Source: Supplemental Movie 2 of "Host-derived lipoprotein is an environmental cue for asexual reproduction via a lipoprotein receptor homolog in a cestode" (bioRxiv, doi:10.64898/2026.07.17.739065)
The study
The authors ask which host-derived factors act on M. vogae tetrathyridia, which live in the peritoneal cavity of intermediate hosts. They compare host species, culture larvae with sera and serum fractions, and test a candidate parasite receptor by RNA interference.

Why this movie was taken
Tetrathyridia were inoculated into the peritoneal cavities of mice and guinea pigs and recovered 1 month later. Two movies go with this comparison: from the order in the text, Movie 1 is guinea pig and Movie 2 (this one) is mouse; the caption itself does not name the host. The frames show one pale larva on a black background in a single panel, with no labels, clock or scale bar. No fluorescent marker is mentioned for these movies, so brightness should not be read as a reporter. Microscope, frame interval, duration and scale are not stated (89 frames).

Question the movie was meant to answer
What do the shape and motility of a tetrathyridium recovered from this host look like, for comparison with one from the other host?

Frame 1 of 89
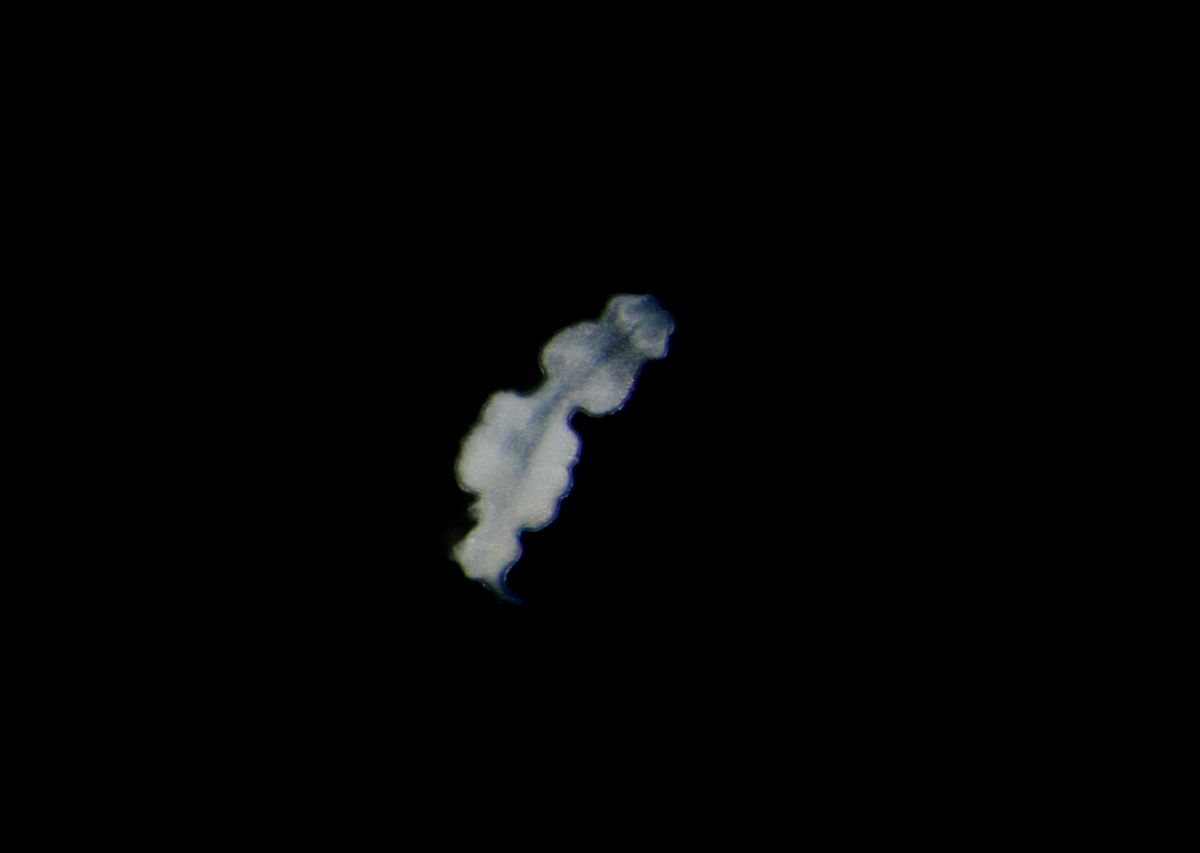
This is a tetrathyridium, a gutless tapeworm larva that feeds through its syncytial tegument, so peritoneal fluid supplies both its nutrients and any host signals. The translucent, blunt end with paired rounded rims is probably the scolex, with some of its four suckers in view; the unsegmented hindbody tapers to a thin tail. In cestodes, circular and longitudinal muscles beneath the tegument squeeze and shorten a soft parenchyma with no rigid skeleton, under the control of ganglia in the scolex and longitudinal nerve cords. Calcareous corpuscles, most abundant in the rear of these larvae (PMC2917415), probably help make the hindbody scatter light so strongly. The darker midline track could be excretory canals or simply thinner tissue.

The experiment asks whether the host's internal environment sets larval form and movement, presumably here after a month in a mouse. In mice this species is known to multiply asexually, but I see only one scolex-like end and no clear division.

The body is unevenly contracted: a narrow waist separates a swollen forebody from a broad hindbody, and a second waist, about as narrow, sets off a small tail section. This suggests local circular-muscle contraction displacing tissue to either side. The scalloped margins fit tegument folding as longitudinal muscle shortens the body, although fixed lobes would look the same. Whether these constrictions travel or relax will show if they are active.

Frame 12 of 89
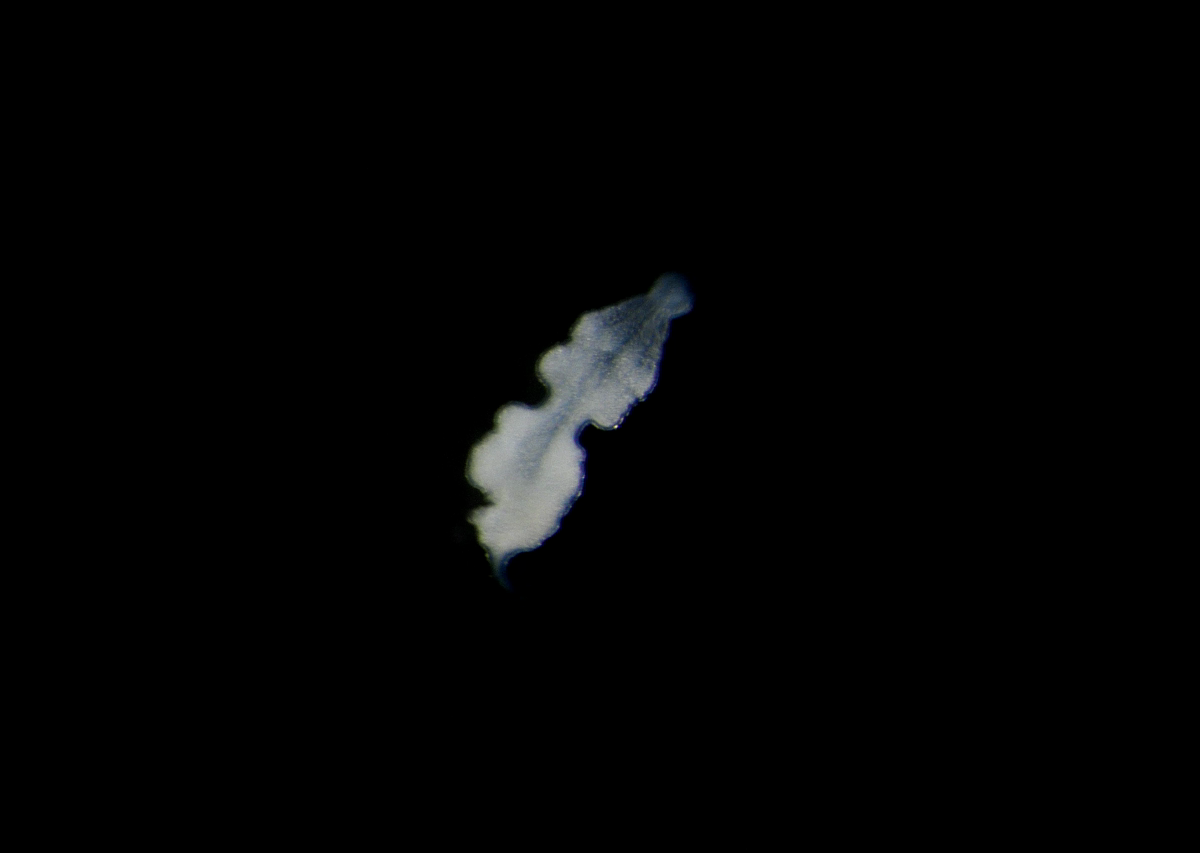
The larva draws its head in and then pushes it out, while its constrictions shift toward the tail. The broad scolex first merges with the swelling behind it as their groove smooths out, and the whole body shortens slightly; the scolex then narrows and pushes forward as a small knob on a tapering neck. Circular muscle squeezing the soft parenchyma would drive this extension. Fine lines converging on the knob's base could be longitudinal muscle bundles, excretory canals or stretched tegument.

The main waist stays narrow but moves rearward through the tissue. It starts nearly two-thirds of the way from tail tip to head and ends near the middle, and the share of the body behind it falls from roughly 65% to 54% (assuming a round cross-section). The forebody gains what the hindbody loses, so this is a travelling contraction rather than a fixed shape.

Farther back, the posterior constriction runs out against the tail base, opening on the inner side but staying notched on the outer side, as the tail draws forward. That fits an earlier band reaching the end of the body, probably with some longitudinal shortening. The inner margin there grows smoother, so shortening alone does not make the scallops. This is a probing reach; net crawling is not shown.

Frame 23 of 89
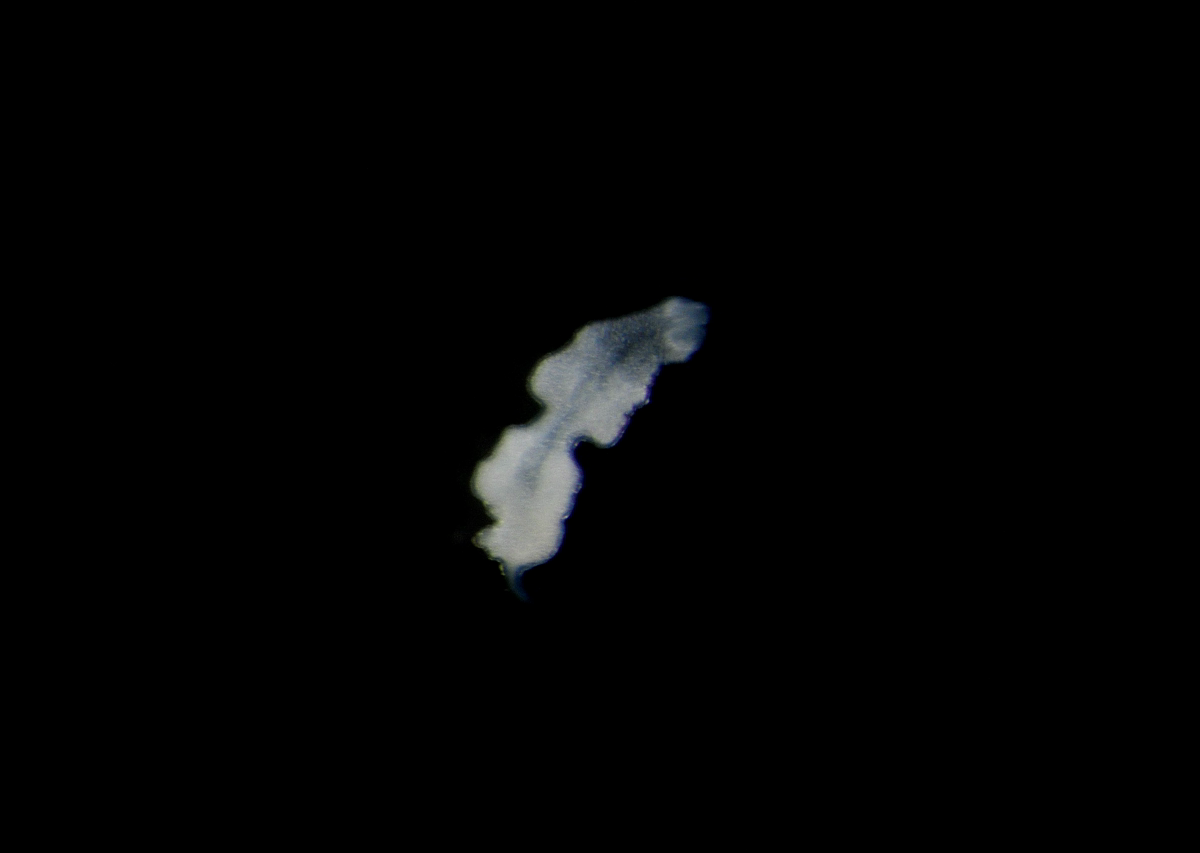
The larva finishes its reach, lengthening until about frame 18, then turns its head and starts to shorten. The scolex widens again from the narrow knob, and a round sucker rim comes into view first, followed by a broader, paired-looking end. This strengthens the scolex identification. The muscle squeezing the tip has probably relaxed, though the head rolling toward us could also expose the sucker. Nothing shows it gripping.

The forebody swings sideways and bends more sharply against the hindbody. Its outer margin loses the groove between two lobes while its inner margin stays finely crinkled, which fits stronger longitudinal-muscle shortening on the inner side.

The waist seems to stay put, but tissue is passing forward through it: the forebody fattens as the hindbody loses bulk, leaving somewhat under half the body behind the waist. Its inner notch flattens, then deepens again as the hindbody shoulder bulges, so the band's tension varies as it travels. Further back, a second indentation forms opposite the existing notch, as a partial ring of circular contraction would produce. Local contractions therefore seem to be superimposed on a slow rearward wave, and the larva barely travels.

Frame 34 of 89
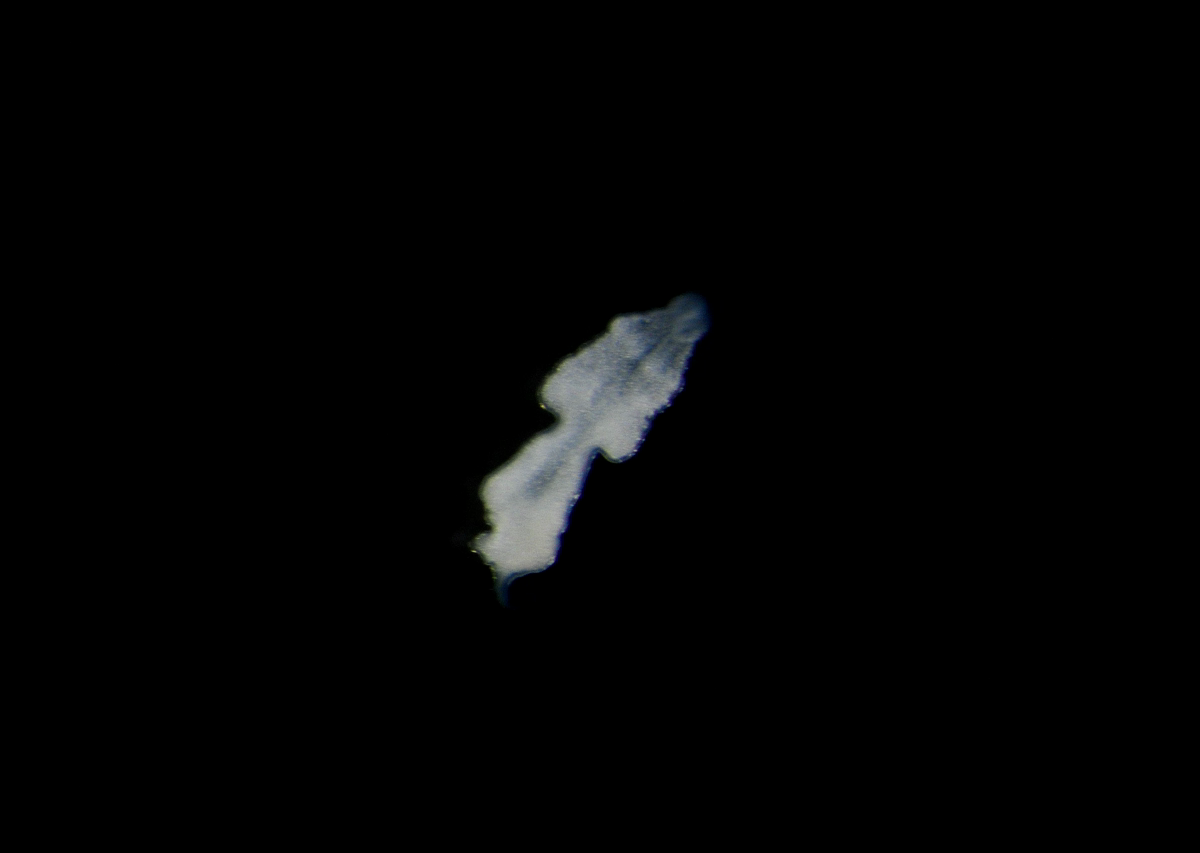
The larva draws its head back against the forebody, then begins another reach. The dark neck disappears as the scolex broadens and settles against the tissue behind, probably because longitudinal muscle shortens it. Rounded compartments separated by dark furrows appear there, just behind the sucker rims. They could be suckers and their muscle, but neck tissue bunched by the shortening fits their position better. A narrow knob, still bearing a faint rim, then pushes out ahead of them, as renewed circular-muscle squeezing would produce. This second narrowing suggests repeated probing.

Meanwhile the forebody swings back into line with the hindbody. The hindbody loses its bulging inner shoulder and slims with little change in length, so its bulk is moving forward through the waist: circular muscle is probably tightening farther back, widening the narrow zone behind the forebody. The indentation opposite the posterior notch fades, showing that it was transient; the notch itself and the main waist persist. The dark midline track stays continuous through these changes, favouring a lasting anatomical feature, though not identifying it. The tail tip swings outward, with little net travel.

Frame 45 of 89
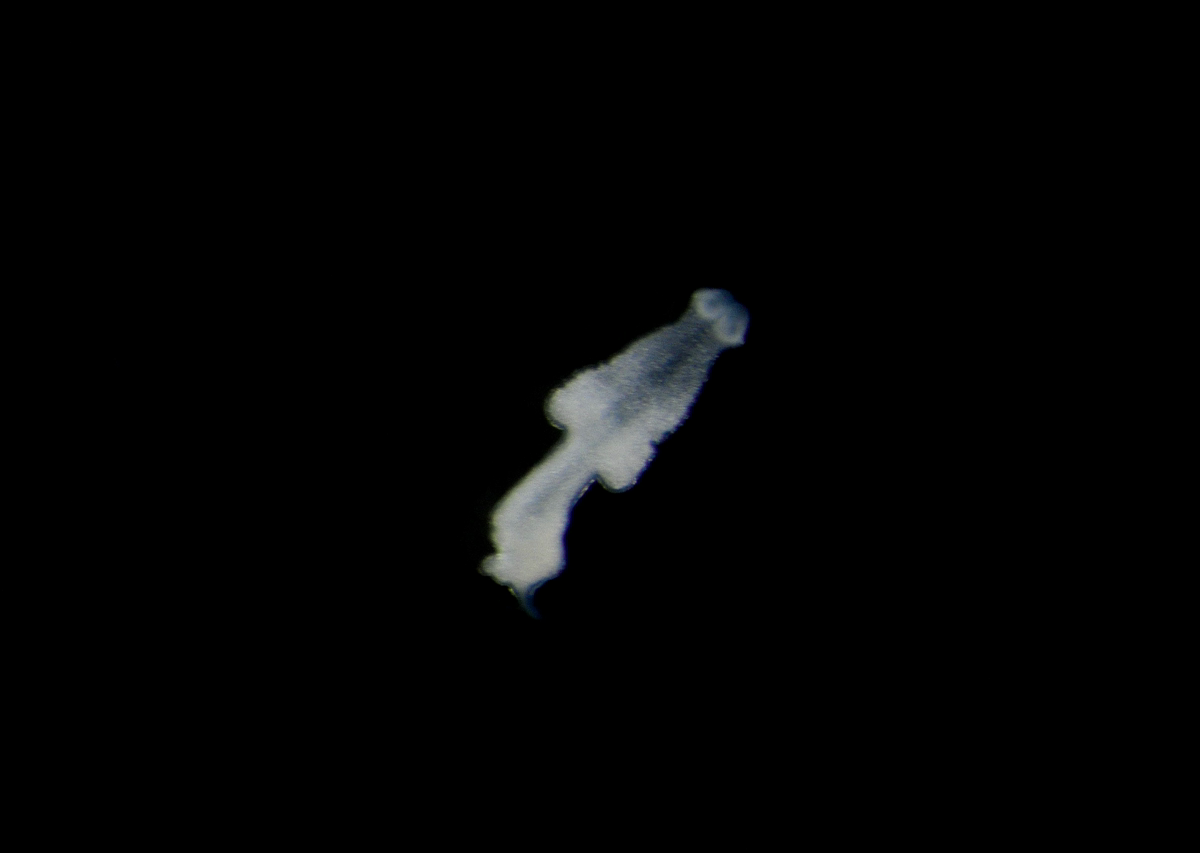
The larva now completes the reach, pushing its scolex out on a lengthening neck. Circular muscle probably squeezes the forebody while longitudinal muscle relaxes: the furrows behind the head smooth out, the outer bulge there flattens, and the front of the forebody becomes a tapered, more translucent cone as its tissue stretches. The rounded compartments disappear into this cone while at least two cup-like suckers come into view at the tip, so those compartments were bunched neck tissue rather than suckers.

The scolex begins as a narrow knob and widens as the neck extends, the same order as in the first reach. That repeat suggests one sequence, with the tip squeezed forward first and the suckers spread afterward. Some of the widening may be the head rolling toward us, and nothing shows the suckers attaching.

The paired rear lobes of the forebody stay thick, with a sharper notch ahead of the inner one. Behind the waist, the front of the hindbody narrows into a stalk, consistent with circular contraction spreading rearward; the tissue behind the waist drops from over a third of the body to about a quarter as the forebody takes up its bulk. The posterior notch persists while the tail swings back toward the inner side.

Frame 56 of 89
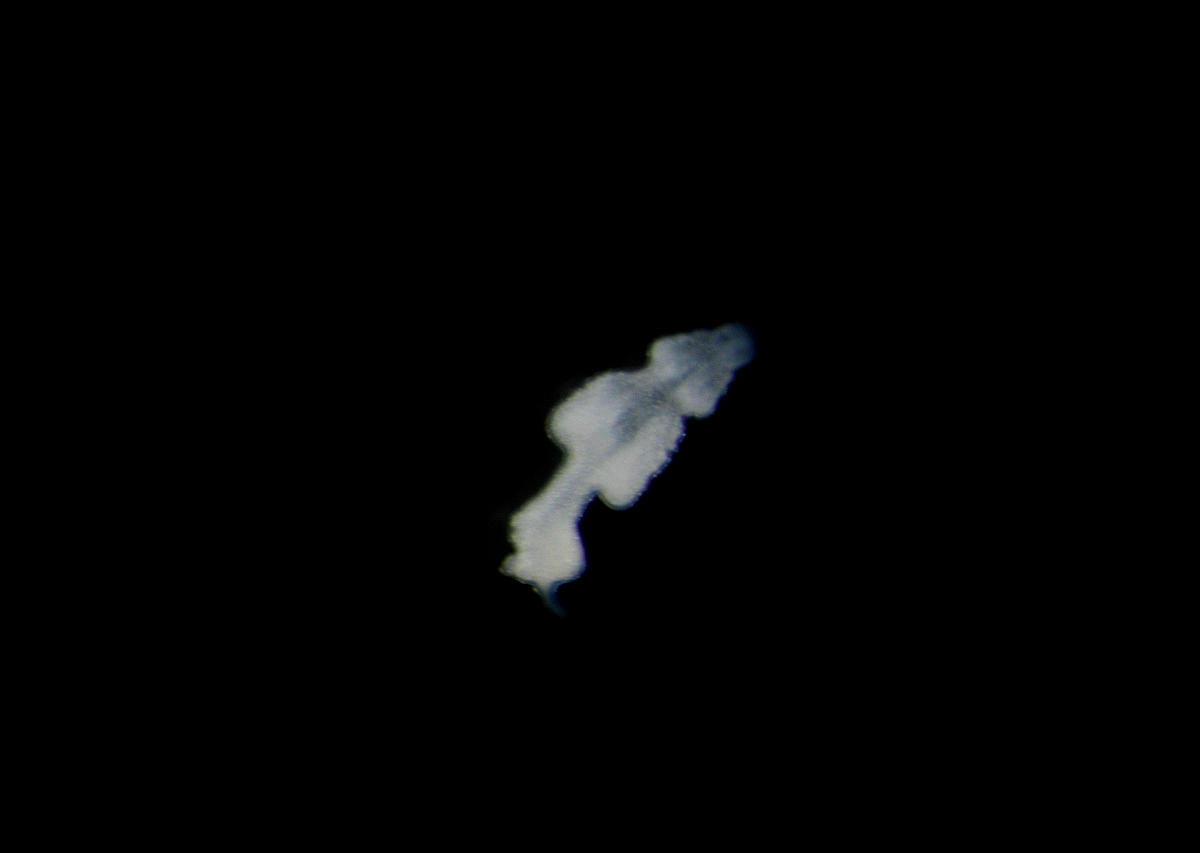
The larva now reshapes its forebody, thickening the neck it had just stretched. The tissue behind the suckers broadens into shoulders, and the narrowing that lay just behind the scolex moves back along the neck, leaving a swollen collar in front of a deepening groove. About 7% of the body lay ahead of this band as the retraction began; by now about 20% does, so it is sweeping rearward. The scolex swings slightly toward the inner side and blurs. Longitudinal muscle is probably shortening the collar while circular muscle tightens in successively more rearward tissue. The furrowed collar resembles the earlier bunched neck, supporting repeated extension and bunching. In burrowing soft-bodied animals such bulges can act as anchors; here nothing shows grip.

The main waist also keeps moving back. Tissue from the stalk passes forward through it and spreads into the broad rear lobes of the forebody, while what remains of the hindbody shortens and its outer margin buckles into scallops. Longitudinal contraction can therefore fold this margin, though not in every shortening. The hindbody's dark midline patch fades, suggesting that tissue thickness contributes to that contrast.

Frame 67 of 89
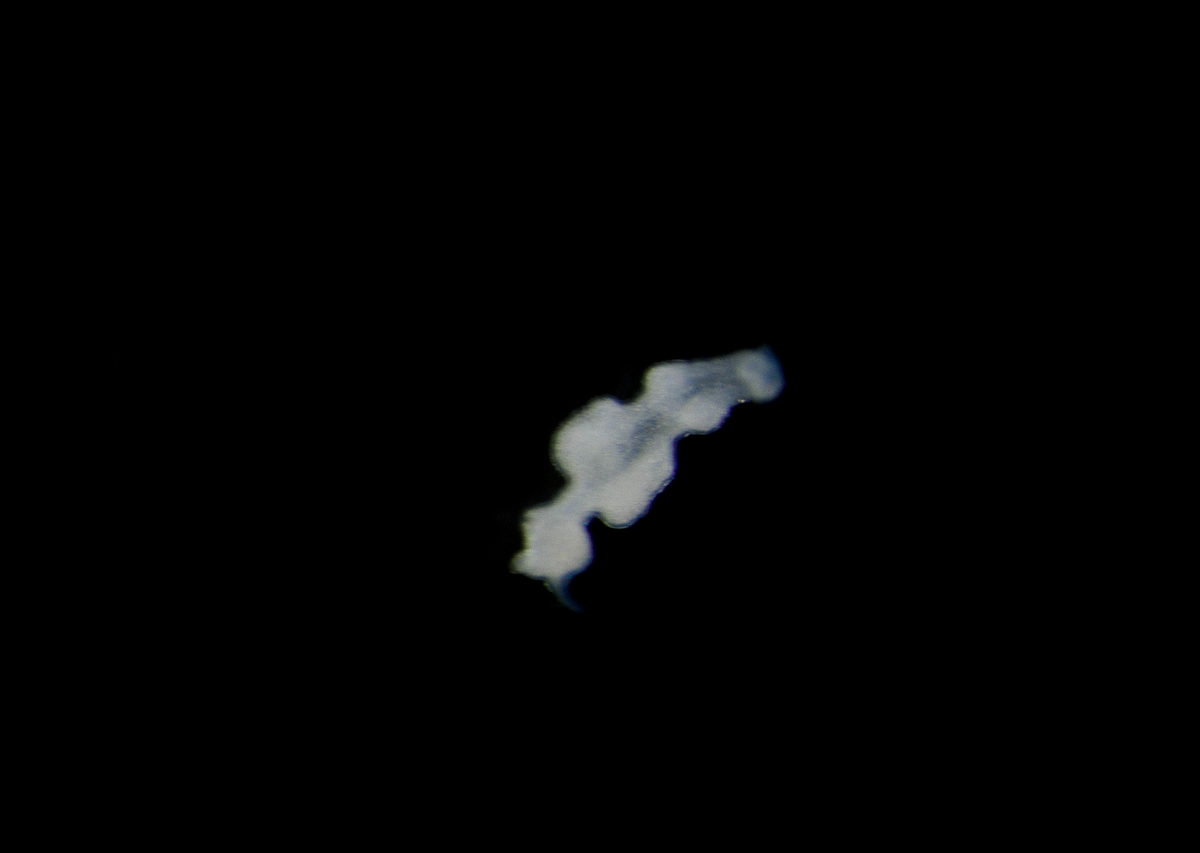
The larva makes a short reach and then draws back, while both of its waists keep moving rearward. Circular muscle probably squeezes the front of the collar into a slim, translucent neck behind a narrow, flared tip with sucker-like rims; the body is longest near frame 62. The neck then shortens again and the scolex swells into a rounded knob, though rolling and blur could contribute.

Unlike the earlier reach, the collar's rear stays swollen and the groove behind it deepens into a second waist. This waist works back through the tissue behind it, so the collar gains material as the rear forebody loses it from its front end. That fits circular contraction passing rearward, not one fixed ring of muscle.

Behind the main waist, the stalk shortens without thickening, because much of its tissue slips forward through the waist into the rear forebody; some longitudinal shortening behind it is also likely. A rounder hindbody now lies close to the forebody, with about a sixth of the body left behind the waist. Two constrictions with a bulge between them are thus travelling toward the tail together, as in peristalsis. The tail barely moves forward, so this is not crawling.

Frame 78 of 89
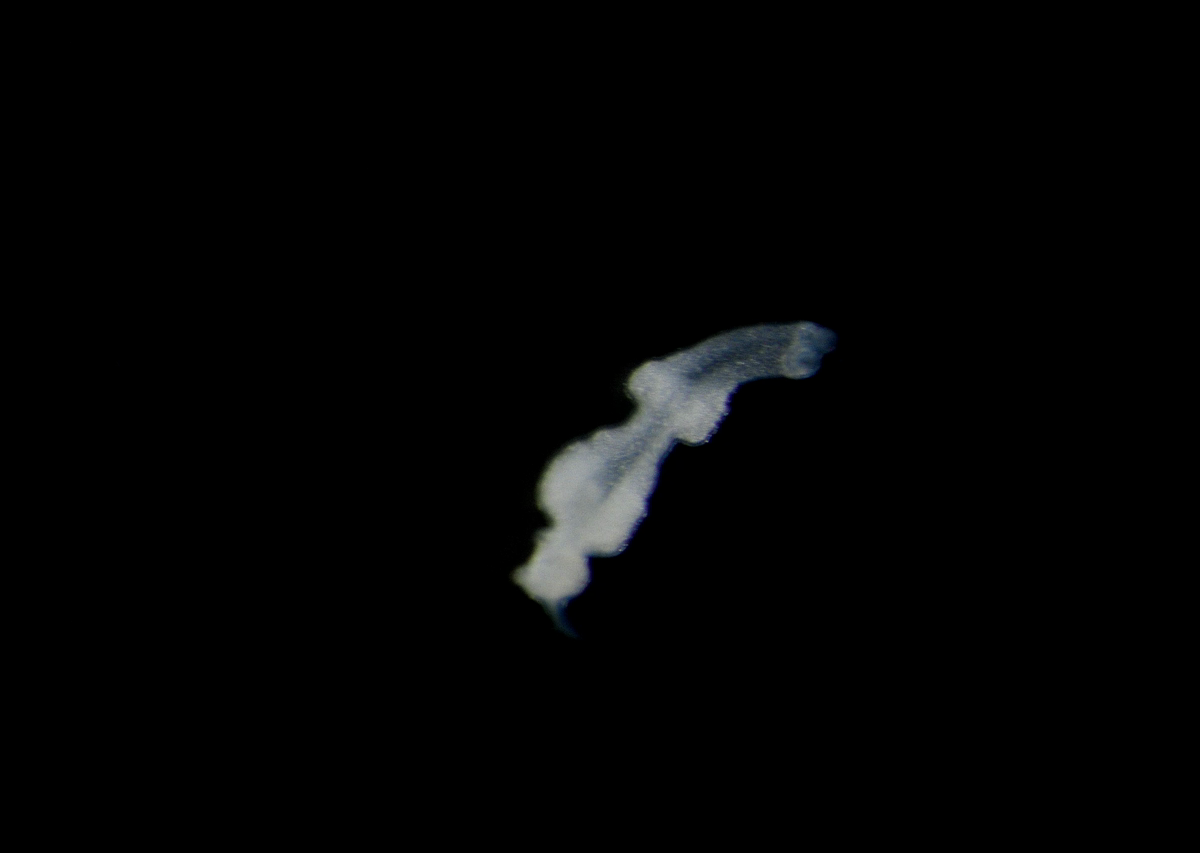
The larva makes its longest reach so far, about a fifth longer than before it, and the lengthening spreads back from its neck. The neck first stretches into a slim, translucent tube, as squeezing by circular muscle would produce, then arches toward the inner side, probably through stronger longitudinal pull there. Fine lengthwise streaks and specks show through it, perhaps muscle bundles and calcareous corpuscles. A small mobile lobe pushes out beyond at least one cup-like sucker; it could be the scolex apex or another sucker seen in profile.

The collar's paired lobes persist, but the second waist behind them lengthens, the front of the rear forebody tapers, and the dark midline track extends. Circular contraction is recruiting tissue farther back, so the share of the body behind this waist drops from about three-quarters to under 60%.

Behind the main waist the stalk disappears: tissue that formed it has passed into the rear bulge, which now sits almost directly on a compact tail section. The main waist itself begins to widen. The collar and tail shift slightly back as the head advances, suggesting extension without firm anchorage rather than crawling.

